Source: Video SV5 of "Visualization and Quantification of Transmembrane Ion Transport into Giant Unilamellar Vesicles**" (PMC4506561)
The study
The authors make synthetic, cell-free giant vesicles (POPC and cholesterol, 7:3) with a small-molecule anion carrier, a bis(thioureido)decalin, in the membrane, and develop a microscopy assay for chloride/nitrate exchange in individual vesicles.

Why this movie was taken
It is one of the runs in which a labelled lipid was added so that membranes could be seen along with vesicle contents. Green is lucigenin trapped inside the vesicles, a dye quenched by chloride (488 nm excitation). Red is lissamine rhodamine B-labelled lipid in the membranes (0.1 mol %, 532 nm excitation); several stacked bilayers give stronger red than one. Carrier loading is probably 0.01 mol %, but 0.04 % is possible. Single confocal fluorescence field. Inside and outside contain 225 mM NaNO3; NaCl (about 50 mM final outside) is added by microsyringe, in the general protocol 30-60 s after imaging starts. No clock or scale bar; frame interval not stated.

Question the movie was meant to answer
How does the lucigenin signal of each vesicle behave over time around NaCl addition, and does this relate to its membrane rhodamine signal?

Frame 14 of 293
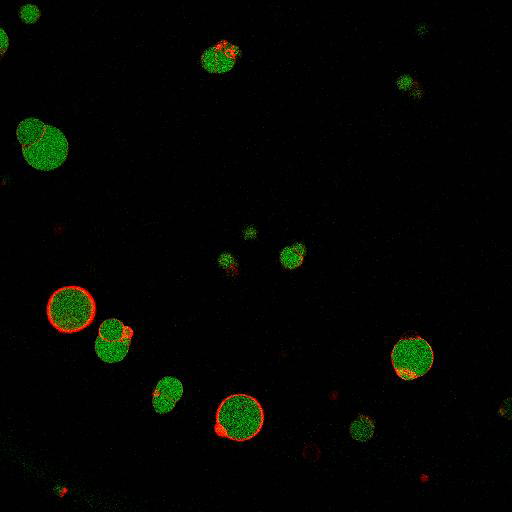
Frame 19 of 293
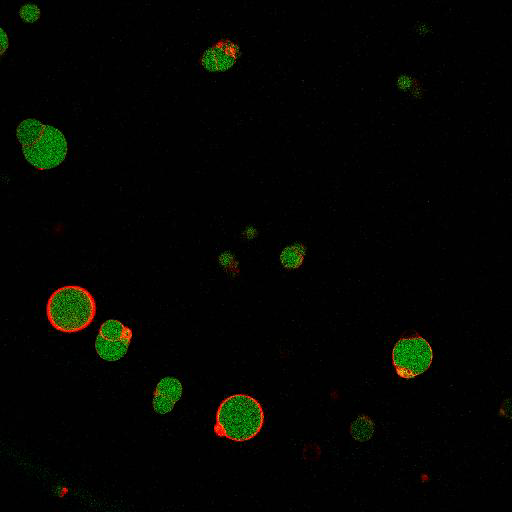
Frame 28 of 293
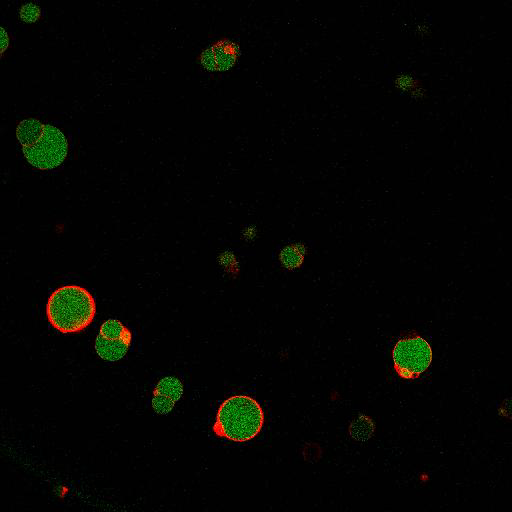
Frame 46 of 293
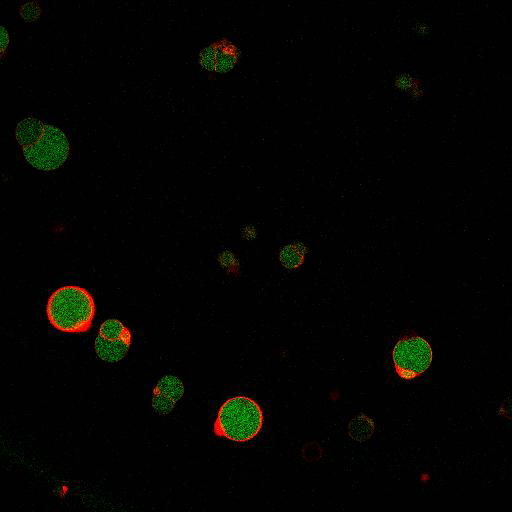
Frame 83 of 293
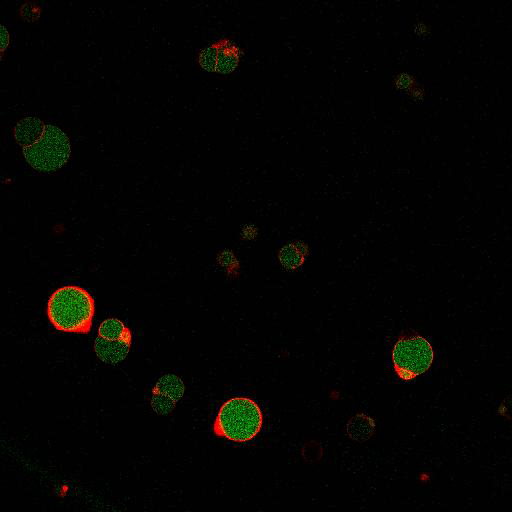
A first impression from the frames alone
Thick-rimmed vesicles contract and brighten much later than thin-rimmed ones. Seen: thin-rimmed vesicles contract between about frames 10 and 19, whereas both thick-rimmed vesicles hold their size then and shrink slowly over roughly frames 20-80, with a slight lucigenin rise. Known: water crosses bilayers readily compared with ions. Inference: stacked bilayers may slow water loss in series, or the stack may resist shrinking until spare membrane can be folded away. Either way rhodamine rim strength would predict osmotic as well as anion kinetics, and concentration of dye would hide some early quenching in these vesicles.

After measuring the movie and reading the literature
Multilayered vesicles lose water more slowly
After salt was added outside, the two artificial vesicles with the brightest, many-layered membranes (2 of 2 in this movie) took about 7 and 19 times as long to half-shrink as single-layered neighbours, and two vesicles with intermediate membranes were slightly delayed.

What is missing comes first. No z-stack, sucrose control or independent layer count exists, only four slowed vesicles are available, and one form of the water-loss model failed. The timing difference is seen; its cause is inferred.

When NaCl is added outside a vesicle, water leaves and it shrinks. All 8 tracked thin-rimmed vesicles reach half of their contraction by frames 11-15. Both thick-rimmed vesicles (2 of 2) are far later, at about frames 32 and 67, with three separate edges agreeing. Over frames 10-19 the thickest does not shrink and the other loses 0.4 px; each then loses just over 1 px by frame 80, against frame noise of 0.04 px. The thickest continues shrinking to the end.

The source paper labels these same vesicles A and B, with rims of about 250 and 150 units, two intermediates C and D with 50, and ordinary ones with 25. C and D are delayed by only 2-4 frames. Relative delays of 18.7, 7.3, 2.3 and 1.7 keep the order of the rim ratios 10, 6, 2 and 2 but are not proportional.

Late salt arrival is unlikely, because thin neighbours between A and B contract promptly. Focus did jump at frames 3-9, and the smallest thin vesicles shrink implausibly far, probably partly a section shift; the larger ones regain their frame-1 size by frame 10. A one-resistance model fits A and B with a bath 1.18-1.20 times the starting osmolality, near the calculated 1.16, but fits C poorly, and a bath history taken from thin vesicles does not fit A or B. Serial bilayer resistance remains the best reading, at about 70%; mechanical resistance and buffering by interlamellar water were not directly tested.

In the second rhodamine movie (1 of 1 usable, 6 vesicles), time to 50% contraction does not follow rim brightness, whereas time to 90% does; that measure was singled out after seeing both. The other four movies have no membrane label.

The late brightening (x1.13-1.14) is real, but thin vesicles brighten similarly and sooner. Concentration of dye fits the paper's carboxyfluorescein control. Whether it hides early chloride entry cannot be told.

The paper reports slower anion exchange in multilamellar vesicles and osmotic shrinkage in general, without linking them in what I read. That multilamellar vesicles hinder water exchange is already stated in PMC13636042. What is left is a small single-vesicle example and a caution for the assay.

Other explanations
1. Stack mechanically resists shrinking until spare membrane folds away: about 10%. For: a red crescent grows on T1 as it shrinks. Against: osmotic stress near 2 bar far exceeds plausible bending or adhesion stress (inference); fitted final volumes match osmotic equilibrium. Not directly tested.
2. Extra water and solute in interlamellar spaces or attached clumps buffers the lumen, or lamellae separate: about 10%. For: T1's excess delay; in sd7 the thick vesicle's outer rim stays near 17.9 px to about f51 while its lumen shrinks. Not resolved.
3. Section shift or focus: about 5%. For: focus moved at f3-9; small thin vesicles shrink implausibly far; T2's centre moves up to 1.8 px after f20. Against: three edges move together, the larger vesicles return to their f1 size at f10, and T1 and T2 change during the stable period.
4. Uneven salt arrival: about 5%. Against: prompt neighbours beside both thick vesicles. Onset does vary in sd7 (10% contraction f12 to f25).

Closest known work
Nearest opened: PMC13636042 says multilamellar or entrapped vesicles substantially hinder water diffusion and probably explain low earlier permeability values. Same principle; differs in being a bulk neutron-scattering study of gel-phase vesicles, and an inference, not a per-vesicle measurement.
PMC4506561 (source, opened): same vesicles, slower anion exchange with lamellarity, general osmotic shrinkage; does not connect shrinkage rate with lamellarity.
PMC12686261 (opened by keyword): review of GUV ion transport; returned passages do not mention the effect.
PMC12464136 (opened by keyword; abstract): nystatin passing nested vesicles; serial-barrier idea, not water.
PMC4197780, PMC10859933 (not opened; abstracts): osmotic relaxation of giant vesicles, not graded by lamellarity.
Left as new: only the per-vesicle pairing, in one field, of rim brightness with shrinkage time, for 4 slowed vesicles.

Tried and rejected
Shared-bath model with thin vesicles as osmometer: failed. Step-bath model: good for T1 and T2, poor for M. Two-exponential fits: degenerate for T1 (A 0.80, B 0.78), so half-times used. Circle fit of M's rim and threshold area of D1up: noisy because of attached clumps (D1up misfit RMS 0.24). sd7 outer rim: confounded by clumps. sd7 half-times: no relation to rim. Hidden early quenching: cannot be separated from bleaching or self-quenching. Seven searches found no per-vesicle lamellarity versus osmotic shrinkage report in open PMC; older closed biophysics was out of reach, so absence is weak evidence.

